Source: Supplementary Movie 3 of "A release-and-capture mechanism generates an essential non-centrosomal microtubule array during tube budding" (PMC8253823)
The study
The authors ask how the cells of the salivary gland placode, an epithelial patch in the embryo that forms a tube, organise microtubules that are not attached to centrosomes. Among other methods, they use a laser to cut microtubules in living embryos and film the minus-end-binding protein Patronin.

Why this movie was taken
It is the control for the cutting experiments. Epidermal cells of a living Jupiter-GFP Patronin-RFP embryo are filmed. Between frames 2 and 3 a pulsed near-infrared laser (800 nm) is focused on a subapical area without microtubules, just below the apical microtubules. Jupiter-GFP (green) binds and labels microtubules; Patronin-RFP (magenta) reports Patronin. Three panels show the same field: left green, middle magenta, right both combined. Frames are 1.13 s apart; the printed clock runs from 0.00 to 23.73 s over 22 frames. The scale and the exact position of the laser spot in these frames are not stated.

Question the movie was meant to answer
Does the Patronin-RFP or microtubule signal change after a laser exposure aimed away from microtubules, and if so where and when?

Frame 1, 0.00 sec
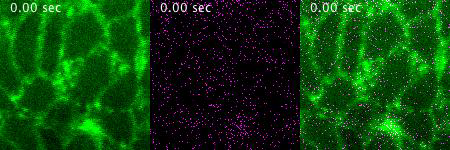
These epidermal cells probably keep a mixed microtubule array. In earlier fixed embryos, epidermis around the young salivary placode had a dense sheet of microtubules under the apical membrane with few reaching deeper, and loss of centrosomal attachment was shown for placodal cells (PMC4064686). Minus ends not held at a centrosome would be prone to depolymerise, and Patronin binds and protects them. Cutting a microtubule creates a new minus end that Patronin could cap. But a pulsed infrared laser also deposits energy, and could bleach fluorophores or damage cytoplasm. This control aims the laser just below the apical microtubules, to ask whether exposure alone brings in Patronin or alters microtubules.

Before the exposure, Jupiter-GFP shows microtubules concentrated around the cell margins, with dense patches where several cells meet, while the cell interiors are dim. That fits a section through microtubules lining the cell sides, though single filaments are not resolved. Patronin-RFP forms no compact focus and is near noise level over most of the field, but over the brightest microtubule patch its specks are clearly denser, nearly twice the field average. Some Patronin may sit in that bundle, or Jupiter-GFP may bleed through weakly.

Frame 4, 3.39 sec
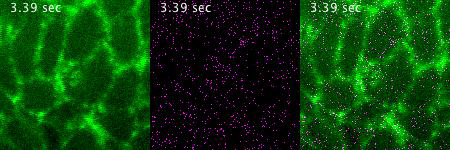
The microtubule array comes through the laser exposure, between 1.13 and 2.26 s, without a visible break, but both markers dim at that step. Jupiter-GFP falls by about 7% across the field, in dim cell interiors as well as along margins, and stays there at 3.39 s; Patronin-RFP falls by a similar fraction. So general a loss suits mild bleaching or a small jump in depth better than microtubule disassembly.

The biggest local change is over the brightest microtubule patch, steady before exposure. It thins to a band and loses about a fifth of its Jupiter-GFP, and the Patronin-RFP density over it drops by about three quarters. The dense patch where the central cells meet also resolves into a narrower margin with a looped tuft inside the neighbouring cell. Margins elsewhere shift too, so a depth change probably contributes.

Patronin gains no focus in the first frame after exposure. In the same study's cutting movies a compact, persistent Patronin-RFP focus is already there at that moment, far stronger than anything here. At 3.39 s a weak cluster appears inside the large upper cell, too brief so far to call recruitment.

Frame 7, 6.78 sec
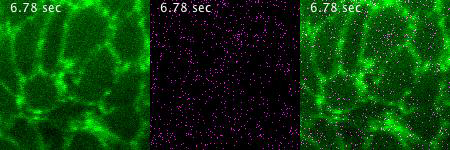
The microtubule array stays intact to about five seconds after exposure, while its local arrangement keeps changing. In the central cell, the looped Jupiter-GFP tuft separates from the neighbouring margin: a small dark pocket is visible between them by 4.52 s, is clearest at 5.65 s, and persists as the tuft shrinks to a small clump. At its clearest the pocket is only slightly dimmer than the rest of that cell's interior. It may be ordinary cytoplasm enclosed by a bent strand, or a small organelle excluding microtubules. Its gradual opening is less like immediate bleaching, but with the laser spot unknown, mild local damage remains possible.

The same cell's lower margin sharpens into a thin line, while its lower right margin fades to a spot by 6.78 s. These opposite changes suit a tilting or shifting tissue better than general depolymerisation.

Patronin-RFP does not build up at the tuft or pocket. The interval's one distinct cluster lies inside the large upper cell at 6.78 s, close to where one appeared at 3.39 s and away from the pocket, so a faint, intermittently focused Patronin particle is possible.

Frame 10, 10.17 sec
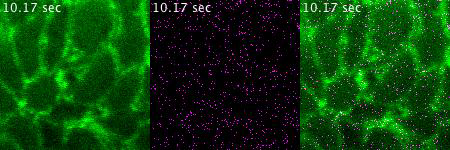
The epidermal cells keep their microtubule array eight to nine seconds after exposure, and regions that seemed to be thinning recover. Jupiter-GFP fills in again along the lower right margin by 7.91 s, weakens at 9.04 s and partly returns at 10.17 s; the neighbouring junction flickers similarly. Such quick, reversible changes suit tissue moving through the focal plane better than lasting damage. In the central cell, the tuft spreads back into faint strands around the dark pocket, probably microtubule bundles bending or coming into view.

Patronin-RFP gives its strongest cluster yet at 9.04 s inside the large upper cell, with another over the bright microtubule patch about as strong as the density there before exposure. Both have largely dispersed by 10.17 s. The upper cell had weaker clusters at 3.39 and 6.78 s, so a faint Patronin particle moving in and out of the section is more likely than noise alone. Neither cluster persists or grows as sustained recruitment to new minus ends should, and the tuft gains none.

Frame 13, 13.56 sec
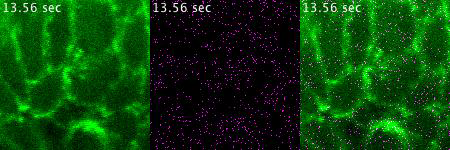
The cells keep their microtubules about 12 seconds after exposure, while the dark pocket beside the central margin stops being enclosed. At 11.30 s it is still as dark as at 10.17 s. By 12.43 s the strands bounding it have thinned, and the gap is as dim as the central cell's interior and continuous with it. Microtubules therefore did not fill a hole. The pocket looks more like cytoplasm that a bent bundle had fenced off, although a small organelle leaving the section is possible.

The same margin becomes a longer, narrower line, and the small rounded cell beside it regains a nearly continuous lower outline. The brightest band condenses into a smooth arc capping the cell below. Meanwhile, margins on the far side of the central cell lose definition. Gain on one side and loss on the other again suit tissue shifting through focus better than net growth or loss of microtubules.

Patronin-RFP clusters again inside the large upper cell at 11.30 s, then fades there. The repeat in one place supports a weak Patronin particle over noise. No focus forms at the pocket, and the loose specks on the far side at 13.56 s are no denser than chance clumps elsewhere.

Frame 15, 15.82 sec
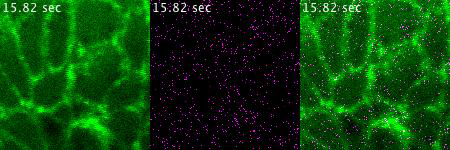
The epidermal cells still show no delayed loss of microtubules 13 to 14 seconds after exposure, and margins that had lost definition reappear. Jupiter-GFP again marks a short oblique margin on the far side of the central cell by 14.69 s. By 15.82 s it traces a nearly continuous boundary between that cell and the large upper cell. The central margin also lines up with the long margin above it. Recovery along several separate boundaries within about two seconds is probably tissue moving back into focus, although local microtubule regrowth could add to it.

The bright arc's Jupiter-GFP is back to about 95% of its level before exposure, so the earlier thinning was no lasting loss. Patronin-RFP over the arc has not followed: it stays slightly above the field, at about a third of its original excess. Bleed-through alone should have returned with Jupiter-GFP, so part of the first signal was probably Patronin that has since bleached, left the section or dispersed. A tiny group of specks beside the tuft at 14.69 s has loosened by 15.82 s, so it is not yet recruitment.

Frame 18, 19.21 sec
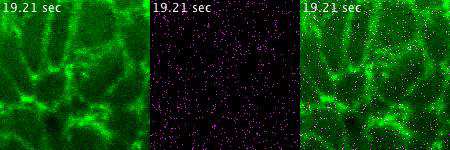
The epidermal cells keep their microtubule array 17 to 18 seconds after exposure, but its bundles are still rearranging. The bright arc capping the lower cell, compact until 16.95 s, loosens into separate strands by 19.21 s. The boundary between the central and large upper cells also broadens into a faint Jupiter-GFP meshwork. Bundles may be splaying apart, or the section may now cut them at another depth; overall loss is unlikely because neighbouring margins persist. The whole sheet is now farthest from its starting position, displaced by about a quarter of the small rounded cell's width, direct evidence that the tissue moves.

In the central cell, a small microtubule clump reappears beside the margin by 19.21 s, leaving a dark gap between them much like the earlier pocket. The gap is no darker than the cell's interior, so it need be no more than cytoplasm between two bundles, and its return argues against a laser-made hole.

Patronin-RFP forms a tiny compact spot on the central margin at 16.95 s, but it is gone at 18.08 s. A passing particle or noise fits better than stable minus-end capping.

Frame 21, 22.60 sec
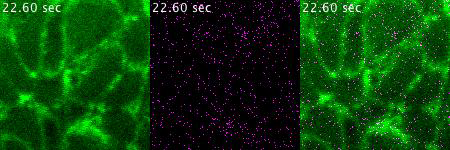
The epidermal cells still hold an intact microtubule array 20 to 21 seconds after exposure. The strands that had splayed from the bright arc merge into a broad wedge by 21.47 s, and the meshwork between the central and large upper cells narrows to a clearer line by 22.60 s. The small rounded cell's lower outline fades as the central margin above it brightens. Meanwhile the sheet slides partway back toward its starting position, so the section is probably still shifting through bundles rather than recording net growth or loss. The dark pocket is again flanked by a faint looped strand in the central cell, supporting a recurring gap or organelle over a lasting wound.

Patronin-RFP stays above the field inside the upper cell in every frame from 20.34 s, most compactly at 22.60 s, when it also clusters over the bright wedge. Recurrence close to the earlier site makes pure noise unlikely, and bleed-through could not readily explain a cluster where Jupiter-GFP is diffuse. A faint Patronin particle or patch is plausible. It is weak and began intermittently, one frame after the first post-exposure image, unlike the prompt, compact focus in the study's cutting movies.

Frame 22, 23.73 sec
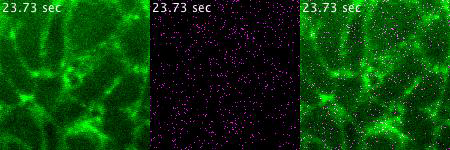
The epidermal cells end the movie with their microtubule array intact, about 22 seconds after the exposure and still rearranging locally. In the central cell, Jupiter-GFP now outlines the dark pocket more fully: the neighbouring margin breaks into shorter pieces as the looped strand opposite brightens. The enclosed centre is no darker than the cell's interior, so microtubules may simply bend around cytoplasm, though an organelle is possible. The boundary between the central and large upper cells blurs again, and the small rounded cell's lower outline stays faint, as expected if focus is still shifting.

Patronin-RFP stays slightly dense inside the upper cell, but more loosely, and the cluster over the bright wedge spreads out. No focus forms around the pocket. Exposure away from microtubules therefore produces no sustained, compact Patronin focus and no progressive microtubule loss. In the same study's cutting movies the laser gives an obvious focus at once, and one about a fifth as strong as that in the early placode, held in place for several frames, should have shown here. A still weaker or moving response cannot be excluded, and the laser position is unknown.

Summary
In other work, Patronin caps and protects microtubule minus ends that are not held at a centrosome, so severing could create new sites for it. In these epidermal cells the laser was aimed where no microtubules should be, testing whether exposure alone triggers a response.

At 0.00 s Jupiter-GFP marks microtubules along cell margins and in a dense patch over a lower cell; Patronin-RFP is near noise except for some density over that patch. The exposure, between 1.13 and 2.26 s, leaves no visible break, but both signals dim by about 7% across the field and Patronin density over the patch falls by about three quarters. A dark pocket opens beside the central cell's margin by 4.52 s, loses its enclosing strands by 12.43 s, and a similar one returns from 19.21 s, ringed by microtubules at 23.73 s. The dense patch thins, becomes a smooth arc at 13.56 s, splays at 19.21 s and forms a wedge by 21.47 s. The sheet drifts by about a quarter of a small cell's width until about 19 s, then partly returns, so margins that fade and reappear probably reflect shifting focus, with some bundle bending or turnover possible. Weak Patronin clusters recur in the large upper cell.

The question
Neither signal shows a gain that can be tied to the exposure. The one change timed to it is a loss: Jupiter-GFP drops about 7% field-wide at 2.26 s and stays near that level, while the bright patch, which lost about a fifth, later regains about 95% of its Jupiter-GFP. Mild bleaching or a small depth jump explains this better than severing. Patronin-RFP gains no focus at 2.26 s; clusters come and go, most clearly at 9.04 s, and none persists at the pocket. In the study's three cutting movies a compact Patronin focus is present in the first frame after exposure and usually lasts ten seconds or more. A stationary focus about a fifth as strong as that in the early placode, relative to noise, should have been visible here. The movie therefore answers the question for strong recruitment, which exposure alone does not cause. Still weaker responses, an unstated laser position, shifting focus and only two frames before exposure leave room for doubt.

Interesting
First, Patronin-RFP clusters recur inside the large upper cell at 3.39, 6.78, 9.04 and 11.30 s and stay above the field from 20.34 s, where Jupiter-GFP is diffuse. They could be a Patronin particle or an apical patch drifting through the section. None was clear in the two frames before exposure, so a weak late response is not excluded. I am fairly confident the signal is real, not of its cause; more frames before exposure, a brighter tag and an embryo lacking the RFP would help.

Second, Patronin over the bright patch falls at exposure and mostly stays low although Jupiter-GFP recovers, apart from brief clusters at 9.04 and 22.60 s. Red-fluorophore bleaching or a change of depth is likelier than Patronin release. Unexposed embryos imaged identically would tell.

Third, the pocket is at most slightly darker than the surrounding cytoplasm and loses its rim rather than filling in. It is probably cytoplasm fenced off by a bent microtubule bundle, less likely an organelle or laser damage, and I am unsure it is one object each time. Rapid z-stacks with membrane and organelle markers, in exposed and unexposed cells, would test this.

